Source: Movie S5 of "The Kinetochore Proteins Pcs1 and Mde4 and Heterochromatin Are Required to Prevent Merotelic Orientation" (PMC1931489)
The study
The authors study how kinetochores attach to spindle microtubules in Schizosaccharomyces pombe, whose kinetochores each bind several microtubules. They compare wild-type cells with mutants lacking kinetochore proteins (Pcs1, Mde4) or Clr4, a factor needed for the heterochromatin that flanks the central kinetochore region of the centromere.

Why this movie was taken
It is one of several live recordings made to follow kinetochores over time, alongside images of fixed cells. The cells are clr4Δ (clr4 gene deleted) and express Nuf2-GFP, a GFP-tagged kinetochore protein, so bright spots report kinetochores. Single panel, greyscale, one fluorescence channel; DNA, microtubules and spindle poles are not separately labelled. 43 frames, 237 by 158 pixels. No clock or scale bar is seen in the first and last frames, and the frame interval and pixel size are not given in the text available. A wild-type Nuf2-GFP movie is the comparison.

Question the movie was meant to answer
How do the positions, movements and shapes of individual Nuf2-GFP kinetochore signals change over time in a dividing cell without Clr4?

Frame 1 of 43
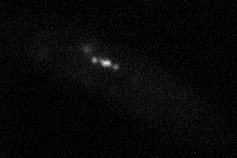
A fission yeast cell without Clr4 is in mitosis, with its kinetochores spread along what is probably the spindle axis. *S. pombe* has three chromosomes, so six sister kinetochores must be sorted, each binding several microtubules through the Ndc80 complex, which contains Nuf2. In interphase the centromeres normally cluster at the spindle pole body and give a single spot. In mitosis, sisters should attach to opposite poles, oscillate along the short spindle, then separate to the poles in anaphase. Clr4 methylates histone H3 on lysine 9, which recruits Swi6 and enriches cohesin around the centromere. Work elsewhere links its loss to lagging chromosomes, probably because a kinetochore with several binding sites can be caught by microtubules from both poles (merotelic attachment). The movie tests how single kinetochores behave when this heterochromatin is missing.

Here the Nuf2-GFP kinetochores have declustered: a bright, elongated signal, probably several unresolved kinetochores, lies between two dimmer foci in a row roughly along the cell's long axis. A fainter, blurred spot lies off this row and may be an out-of-focus kinetochore. The short row would fit a pre-anaphase spindle, but early anaphase with kinetochores left between the poles is also possible, and one frame cannot reveal attachment errors.

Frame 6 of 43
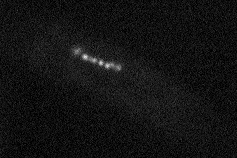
The kinetochores are being pulled apart and regrouped along what is probably a lengthening spindle, without yet gathering into two polar groups. The bright central Nuf2-GFP mass resolved into separate foci, which then changed spacing from frame to frame and split briefly into two uneven groups. By now they form a string of six or seven signals. This fits sister kinetochores separating and moving as their attached microtubules grow and shrink, though individual identities cannot be followed.

The blurred focus moved outward, then sharpened and fell into line with the string. That strengthens the idea that it was an out-of-focus kinetochore, probably near one spindle end. Counted from that focus to the opposite end, the array is now about a third longer; spindle elongation is likely, but a tilting spindle would also lengthen its projection.

Six would match three separated sister pairs; a real seventh could mean one kinetochore is stretched or split, as in merotely. Late metaphase and early anaphase both remain possible.

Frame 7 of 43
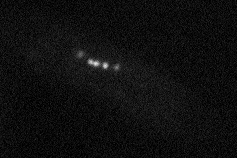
The kinetochores have moved back toward each other, so the spreading in the previous frame was at least partly reversible. The string of six or seven Nuf2-GFP signals has condensed to about five: three bright inner foci, two of them almost touching, flanked by a dimmer one at each end. The inner group drew in most, while the whole array shortened by roughly 15%.

Such a rebound fits sisters still linked by cohesin and oscillating as their microtubules grow and shrink, which favours metaphase over anaphase, when separated sisters should not re-pair. Kinetochores held between the poles by merotelic attachments could also slide back, so anaphase is not excluded.

The inner foci probably each contain overlapping kinetochores, although some signal may have left focus. The possible seventh signal did not persist, so it gives little support for a split kinetochore. My earlier inference of spindle elongation now looks weaker: kinetochore movement or spindle tilt could explain the length changes.

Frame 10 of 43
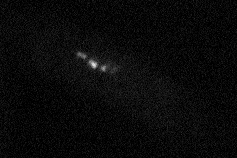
The kinetochores keep shuffling along the spindle without moving apart for good, which again favours a pre-anaphase state. The array ends at almost the same length as before, but its members regrouped. The inner Nuf2-GFP foci first packed together, leaving a wide gap to the kinetochore at the end nearer the cell tip. One focus then appeared in that gap, and now two dim, touching signals lie at that end, next to a bright, elongated central mass, a smaller focus and a faint blur at the opposite end.

The simplest reading is that one inner kinetochore was carried outward as its microtubules shortened, though its identity cannot be followed between frames. Splitting of the end signal is an alternative, since that signal was briefly elongated across the spindle axis.

The central mass is probably overlapping kinetochores. A single merotelic kinetochore stretched between the poles could look similar, but the shape has not lasted long enough to argue for that. The fading far end probably reflects focus rather than lost Nuf2.

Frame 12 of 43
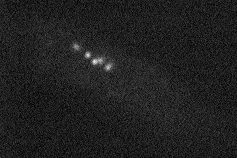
The kinetochores have separated again into individual foci while the array kept about the same end-to-end length, so they are still being redistributed within a spindle of roughly constant length, as expected before anaphase. The bright central Nuf2-GFP mass first appeared as two touching foci. Five signals are now visible: a dim one at the end nearer the cell tip, a compact one inside it, a touching pair, and a bright one at the opposite end.

This supports the earlier reading that the central mass was several overlapping kinetochores, not one merotelic kinetochore stretched between the poles. The compact focus probably came from that mass, carried outward by shortening microtubules, but its track is ambiguous. The far-end signal is again clear, in keeping with focus, not Nuf2 loss. A sixth kinetochore is probably hidden by overlap or out of focus.

The row also changed tilt, perhaps because the spindle swivelled. No focus shows persistent stretching, though unstretched merotely would be invisible here.

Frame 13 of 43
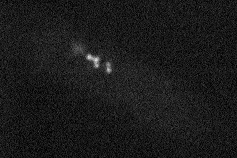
The kinetochores keep rearranging within an array of nearly unchanged length, and all six expected from three separated sister pairs can now be accounted for. The bright Nuf2-GFP focus at the end away from the nearer cell tip now appears as two touching foci. This supports the idea that the sixth kinetochore was hidden by overlap. The inner three have drawn together into a bent, connected cluster, while the kinetochore nearest the cell tip has blurred, probably by leaving focus.

The new doublet lies obliquely to the array, so two kinetochores side by side on different microtubule bundles is likelier than one stretched between the poles, which should elongate along the spindle. Faint bridges within the inner cluster could be optical overlap or slight stretching; one frame cannot decide.

The inner three still sit between the ends, which fits oscillating metaphase kinetochores, although early anaphase with unsegregated kinetochores is not excluded.

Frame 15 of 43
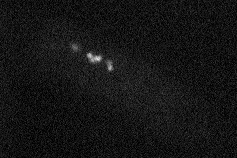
The kinetochores made another reversible excursion along the spindle, which favours continued pre-anaphase oscillation over pole-directed segregation. The far-end Nuf2-GFP doublet opened into two separate foci, one lying toward the middle, then closed into an elongated signal with a dimmer inner part. That opening strengthens the reading of two kinetochores rather than one stretched kinetochore. The inner group also loosened, with a sharp focus lying nearer the cell tip, then condensed into a bent cluster of about three. The tip-end kinetochore remains blurred and slightly farther out, but the modest lengthening of the array is within its earlier fluctuations.

Growth and shortening of attached microtubules, with cohesin or opposing attachments limiting separation, probably drives these returns. While spread, the array could be counted as six or seven, including the blur and a dim patch touching one inner focus, so my earlier count of six is only tentative. The patch might be brief stretching along the spindle, as in merotely, but it did not clearly persist, and overlap or defocus is as likely.

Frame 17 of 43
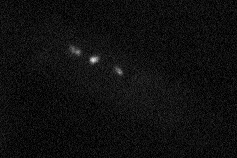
The kinetochores have been pulled into three groups, two at the ends and one between them, which is the clearest hint so far that anaphase may be starting. First, a sharp Nuf2-GFP focus appeared beside the blurred tip-end kinetochore, probably an inner one carried outward as its microtubules shortened. The signals at the opposite end then moved away abruptly, roughly doubling their gap from the middle, while the two dim, touching foci at the tip end stayed about where they were. The array is now some 20% longer between end groups.

The compact central signal is the brightest, so it probably holds more than one kinetochore. Kinetochores left between the poles would fit lagging caused by merotelic attachment, where opposing pulls balance. A metaphase sister pair with overlapping signals would look the same, however, and earlier excursions reversed. The central signal is not visibly stretched. The far-end signal is elongated along the array, so overlap of two kinetochores or stretching of one is possible.

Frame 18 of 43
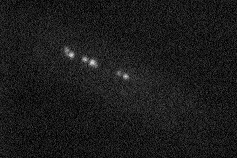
The kinetochores are now pulled further apart at both ends, which strengthens the case for anaphase onset, with some kinetochores left behind between the poles. The array lengthened by about another 20%, and this time both end groups moved outward. Spindle elongation probably contributes, although poles are unmarked and this could still be another large, reversible excursion.

The compact central Nuf2-GFP signal has opened along the spindle into a smaller focus and a brighter one, so it did hold more than one kinetochore. The far-end signal has also resolved into a dim inner and a bright outer focus, favouring two kinetochores over one stretched one. With the tip-end doublet this gives six foci, two per group, as if two sister pairs had separated and the third remained in the middle. The bright central focus has a shoulder toward the far pole, however, which could be another overlapping kinetochore or slight merotelic stretching. Neither end group has merged into the single tight spot expected once kinetochores reach a pole.

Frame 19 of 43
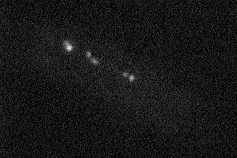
The cell has probably entered anaphase: the end kinetochores separated further for a third frame running, whereas earlier excursions reversed. The array lengthened by another 15% or so, with wider gaps on both sides of the middle pair. The tip-end doublet has drawn together into one compact, brighter Nuf2-GFP signal, as expected if two kinetochores are converging on a spindle pole, while the far-end pair stayed resolved. Spindle elongation probably drives most of the separation, although microtubules and poles are unmarked.

The two middle kinetochores stayed the same distance apart and still lie nearer the tip-end group. If this is anaphase, they are lagging. Opposing pulls on merotelic attachments would explain that, but so would sisters still linked or late to separate. The brighter middle focus has dimmed, probably through defocus or loss of overlap. It remains slightly elongated toward the far pole, which hints at stretching without establishing merotely.

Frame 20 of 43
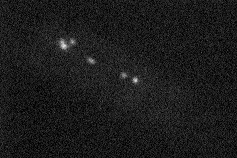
Anaphase segregation is probably continuing, with one of the two middle kinetochores apparently released toward the tip-end pole while the other stays behind. The array of Nuf2-GFP foci lengthened by roughly another 13%, its fourth extension in a row, which makes a reversible metaphase excursion less likely.

A third focus now sits beside the tip-end signal and only one remains in the middle, so the simplest reading is rapid poleward travel by the nearer middle kinetochore. The middle's share of all Nuf2-GFP signal fell from about 28% to 15% while the tip-end share rose from about 42% to 54%. Fusion of the middle pair would have kept that signal in the middle, so release is much the likelier. The tip-end signal still shows two peaks besides the newcomer, so my earlier suggestion that the tip-end pair was converging was premature.

The tentative distribution is three, one and two, and the signal shares are close to that. The remaining middle kinetochore would be the lagging partner needed for three-to-three segregation, and its elongation along the spindle fits opposing merotelic pulls, though overlap could mimic it. At the far end, the outer kinetochore moved poleward while the inner one barely moved, so it may be lagging too.

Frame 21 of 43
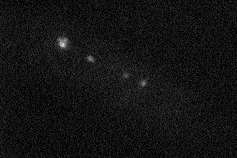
Anaphase segregation is continuing: three kinetochores have probably gathered near the tip-end pole, while two others lag along the spindle. The third Nuf2-GFP focus there has merged with its neighbours into one compact, uneven signal, which supports last frame's reading of a kinetochore released poleward. The array lengthened by a further 13% or so, its fifth extension running, consistent with spindle elongation.

Nearly all the stretching lies on the far side. The outermost kinetochore moved away and opened its gap to the inner one by about half, while the inner one advanced only slightly, strengthening the view that it lags. The middle kinetochore kept its distance from the tip-end cluster, so it made no clear progress toward the far pole, where a three-to-three split would need it. Balanced merotelic pulls would explain both laggards, but weak or late attachment is possible. The middle signal stays slightly elongated without stretching further. Both far-end signals have dimmed, probably through defocus rather than Nuf2 loss.

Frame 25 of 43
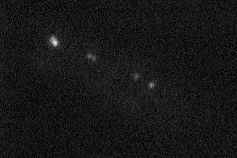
The cell is carrying anaphase forward while one kinetochore remains between the segregating groups and seems to be pulled toward both. The Nuf2-GFP array lengthened by about 18% over four frames, a slower pace per frame than before, so spindle elongation has probably continued more gently. The middle kinetochore fell behind both groups: its distances to the tip-end cluster and to the inner far-end kinetochore each grew by about a quarter.

Its signal has stayed elongated along the spindle and is now faintly two-lobed, the lobes lying about 40% further apart than at the start of the interval, the most persistent stretching so far. It carries about a sixth of all Nuf2-GFP signal, the share of one kinetochore out of six. Two lagging kinetochores should carry about twice that. Both facts strengthen the case for one merotelic kinetochore, with microtubules from opposite poles pulling on separate binding sites, although signal share depends partly on focus.

The inner far-end kinetochore kept pace with its outer neighbour and slightly closed the gap, so my case for it as a second laggard is weaker. The tip-end cluster still shows two lobes, but its share, a little over half, fits three kinetochores.

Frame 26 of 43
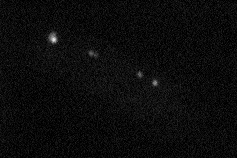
The lagging kinetochore still appears to be held between the poles as anaphase elongation continues. The Nuf2-GFP array lengthened by only about 4%, and the gaps on the two sides of the laggard widened by similar fractions. It therefore kept nearly the same relative position, somewhat nearer the tip-end group, as expected if microtubules from both poles lengthen while holding it.

Its two lobes are now easier to tell apart, a brighter one toward the tip-end pole and a dimmer one toward the far pole, although they are hardly further apart. Unequal lobes along the spindle could mean that one merotelic kinetochore has its binding sites divided unevenly between the poles, with more facing the tip end. Two lagging kinetochores would look alike, but that would make the distribution two, two and two, and it fits the signal poorly: the tip-end cluster holds just over half of all Nuf2-GFP and the laggard about a sixth, close to three, one and two.

The tip-end cluster looks rounder, consistent with tighter gathering near its pole, but its kinetochores are not resolved. The far-end pair moved outward together.

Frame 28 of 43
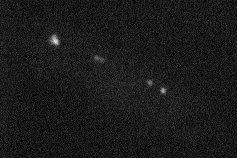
The lagging kinetochore remains held between the poles while the cell continues anaphase elongation, but its two sides no longer lengthen equally. The Nuf2-GFP array grew by about another 7-8%. The laggard's distance to the tip-end cluster grew by about 13%, but its distance to the outermost far-end kinetochore, the better guide to that pole, by only about 4%. It has therefore shifted a little toward the middle of the array. Its gap to the inner far-end kinetochore still widened, because that kinetochore is itself moving poleward. Merotelic bundles to both poles could lengthen at different rates, with the tip-end side yielding faster.

The laggard's two dim lobes are now somewhat more alike in brightness and remain joined along the spindle, barely further apart. My idea of unequally divided binding sites is therefore weaker. Two free kinetochores would probably have drifted apart, which adds to the case for one stretched kinetochore.

At the far end, the inner kinetochore advanced faster than the outer one, closing their gap by about 10%. It is probably a late mover catching up with its pole, further evidence against a persistent second laggard. The tip-end cluster remains compact but uneven and unresolved.

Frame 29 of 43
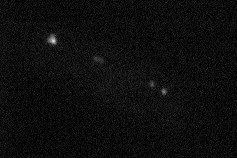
The cell is still in anaphase elongation, with the lagging kinetochore left between the two groups as they move outward. The Nuf2-GFP array lengthened by about another 3%. The laggard's distance to the tip-end cluster grew by roughly 4% and to the outermost far-end kinetochore by about 2%, so both sides still lengthen, with the tip-end side a little ahead. Neither pole is pulling it in, as expected if it is held from both.

Its two lobes are less distinct, though it is still elongated along the spindle. It looks fainter, but the far-end pair dimmed by a similar fraction relative to the tip-end cluster, so this is a change of focus or display, not Nuf2 leaving the laggard. Nothing suggests it stretched further or resolved.

The inner far-end kinetochore closed its gap to the outer one by about another 10%, so it is still catching up with its pole. The tip-end cluster has become roughly triangular, with one bright corner and two dimmer ones. That modestly supports three kinetochores there, and so a three, one and two distribution, but the corners are not resolved foci.

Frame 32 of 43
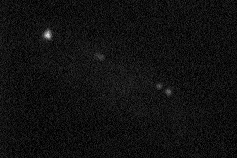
The cell continues anaphase elongation at a steady pace, and the lagging kinetochore is still held between the two outgoing groups. The Nuf2-GFP array lengthened by about 9%, close to 3% per frame. The laggard's distance to the tip-end cluster grew by about 13%, against only 6% to the outermost far-end kinetochore, so it keeps shifting gradually toward the middle of the array. Both sides lengthen, which fits merotelic attachment, but not at equal rates; microtubules on the tip-end side are probably growing, or slipping, faster.

The laggard's two lobes became briefly distinct along the spindle, at similar spacing, before blurring again. The lobe toward the far pole is now the brighter in the last two frames, the reverse of the earlier asymmetry. If this lasts, more of one kinetochore's binding sites may now face the far pole, which would fit the drift; a change of tilt or focus between the lobes could look the same. One stretched kinetochore remains likelier than two linked ones, but is not proven.

The inner far-end kinetochore closed its gap to the outer one by another 20%, continuing to catch up. The tip-end cluster lost its triangular outline, so that shape no longer supports a count of three, although it still carries over half the total signal.

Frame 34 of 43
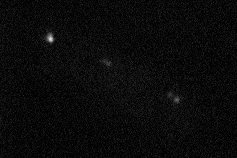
The cell keeps elongating in anaphase, and the late-moving kinetochore at the far end has almost rejoined its neighbour while the laggard stays between the groups. The Nuf2-GFP array lengthened by 5-6%, still nearly 3% per frame. The inner far-end kinetochore closed its gap to the outer one by roughly a quarter, and the two now touch. Shortening of its own microtubules toward the pole, in addition to spindle elongation, probably explains this continued catch-up.

The laggard's distance to the tip-end cluster grew by about 10%, but its distance to the outermost far-end kinetochore by only 2-3%, most of that difference arising in the last frame. This continues its gradual shift away from the tip-end pole toward the middle of the array. Its signal is again brighter on the far-pole side, with a fainter tail toward the tip-end pole, so the reversed asymmetry has lasted. That fits a merotelic kinetochore with somewhat more of its binding sites on the far-pole side, although the brightness could also bias the measured position slightly. The lobes are no further apart, so the kinetochore is not stretching more as the spindle grows.

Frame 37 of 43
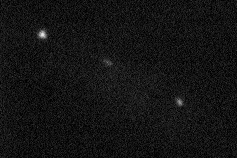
The late-moving kinetochore at the far end has now rejoined its neighbour, leaving the laggard as the only kinetochore signal clearly short of a pole. The far-end Nuf2-GFP pair blurred together, became one elongated signal, then tightened into a compact, brighter focus, as expected if both kinetochores have reached the same pole, although overlap in projection could contribute. The tip-end cluster is also rounder. Neither group can be resolved, but the tip end still holds about twice the signal of the far end, as three kinetochores against two would.

Anaphase elongation continues at close to 3% per frame, and the laggard's two sides differ more than before. Its distance to the tip-end cluster grew by about 15%, against only 3-4% to the far-end group, so its gradual shift toward the middle of the array has speeded up. Microtubules linking it to the tip-end pole are probably lengthening faster, or losing their grip. The laggard remains dim, elongated along the spindle and brighter on the far-pole side, without stretching further, so merotely stays likelier than two linked kinetochores, but unproven.

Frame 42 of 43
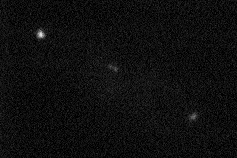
The cell is still elongating in anaphase, and the lagging kinetochore remains suspended between the two polar groups, with neither pole winning. The Nuf2-GFP array lengthened by about 13%, close to 2.5% per frame. The laggard's distances to the tip-end and far-end groups grew by about 12% and 14%, so its long drift toward the middle has stopped just short of the midpoint. The pulls from the two poles may now be balanced, and my suggestion that the tip-end linkage was losing its grip looks weaker.

The laggard still appears as two dim, joined lobes along the spindle, the far-pole lobe remaining the brighter, slightly more separated at times but fluctuating. This persistence, while the groups move apart, best fits merotelic attachment: bundles toward both poles probably lengthen, absorbing most of the separation without strongly stretching the kinetochore. Its share of the signal is still about that of one kinetochore, so two linked kinetochores are unlikely, though not excluded. It also lies slightly to one side of the line between the groups, by a fluctuating amount.

Both polar groups stay unresolved, as expected for centromeres gathered near spindle poles. The far-end signal's changing brightness and width probably reflect focus. The laggard has not been rescued to either pole.

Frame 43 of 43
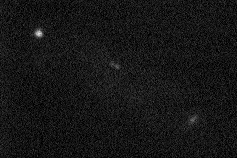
The cell ends the movie still elongating in anaphase, with the lagging kinetochore unresolved between the two polar groups. The Nuf2-GFP array lengthened by about 2%, and the laggard's distances to both groups grew by similar small amounts, so the opposing pulls remain close to balanced. Its two dim, joined lobes stayed about equally far apart along the spindle, the far-pole one still brighter.

The laggard lies further off the straight line between the groups than one frame ago, but this offset has fluctuated while growing gradually in recent frames, and the far-end group is now blurred, so the jump itself means little. The slow trend could reflect a bowing spindle, or bundles that hold the laggard beside the main axis.

Overall, without Clr4, the kinetochores shuffled reversibly, segregated unevenly in time, and left one signal persistently behind. Its share of Nuf2-GFP is about that of one kinetochore, so a single merotelic kinetochore is the best explanation; two linked kinetochores are unlikely but not excluded without labelled microtubules and centromeres. The movie stops before showing whether the laggard reaches either pole, so missegregation is a risk, not an observed outcome.

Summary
Fission yeast sorts three sister kinetochore pairs by attaching each kinetochore, through several microtubules, to one spindle pole. Clr4-dependent heterochromatin flanks this attachment site and, from other work, recruits cohesin; cells without it show lagging chromosomes [PMC5295031].

Times are frame numbers, as no clock or interval is available. In frames 1–16 the Nuf2-GFP kinetochores shuffled reversibly along a short array, as expected of linked sisters pulled by growing and shrinking microtubules. Anaphase probably began around frames 17–19, when the end groups separated without returning. From frame 20 the distribution was probably three, one and two: the tip-end group held about 55% of the signal, the middle one 15% and the far-end pair 30%. One kinetochore at the far end trailed its neighbour, then rejoined it by about frame 37. The array grew 2.2-fold between frames 20 and 43, probably by spindle elongation, while the middle signal stayed between the groups as two dim, joined lobes. It had reached neither pole when the movie ended.

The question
The movie answers this partly. Position and movement are fairly clear: kinetochores moved back and forth (frames 6–15), separated unevenly (17–21), and left one signal lagging (20–43). The laggard shifted gradually from about 36% to 46% of the way from the tip-end to the far-end group between frames 21 and 36, then held that position.

Shape is less certain. The laggard was elongated along the spindle from frame 20; its lobes moved about 40% further apart by frame 27, then hardly more while the array kept growing. The lobe toward the tip-end pole was brighter in frames 21–30, the other one, on average, from 31 on. A single merotelic kinetochore held from both poles best fits, since the signal is about one sixth of the total; two linked kinetochores should be about twice as bright. Focus limits this argument, early identities could not be followed through overlaps, and microtubules were unlabelled.

In the wild-type recording the kinetochores separated as two compact groups of nearly equal signal, with no detectable signal between them. In two other clr4Δ recordings (Movies S1 and S3) signals left between the groups eventually joined one of them, so lagging need not end in loss of position. A few cells give no frequency.

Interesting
First, the far-end kinetochore that trailed its neighbour from about frame 20 caught up by frame 37. It might have had a weaker merotelic attachment that was resolved during anaphase, or have simply attached late. The catch-up is fairly certain, its cause is not. Labelling one centromere together with microtubules and poles, or cutting bundles by laser, would test this.

Second, the laggard's drift toward the middle went with a reversal of which lobe was brighter. More of its binding sites may have come to face the far pole while the tip-end bundle grew or slipped faster. Both changes are measured, but the link is a guess, and tilt or focus could alter the lobes. Imaging the bundles on each side would test it.

Third, the end groups separated quickly in frames 17–21, then at a slower, nearly constant speed, and the far-end group travelled about two and a half times as far as the tip-end group from frame 20 to 43. The fast phase may combine kinetochore travel to the poles with spindle elongation. The array began nearer one cell end and finished roughly centred, so the nearer pole probably simply had less room before meeting its tip. Some drift of the cell is possible. The later speed per frame was close to that in the wild-type recording, which gives no sign that the laggard slowed elongation, if interval and scale are the same. Imaging poles with a membrane marker would test both points.

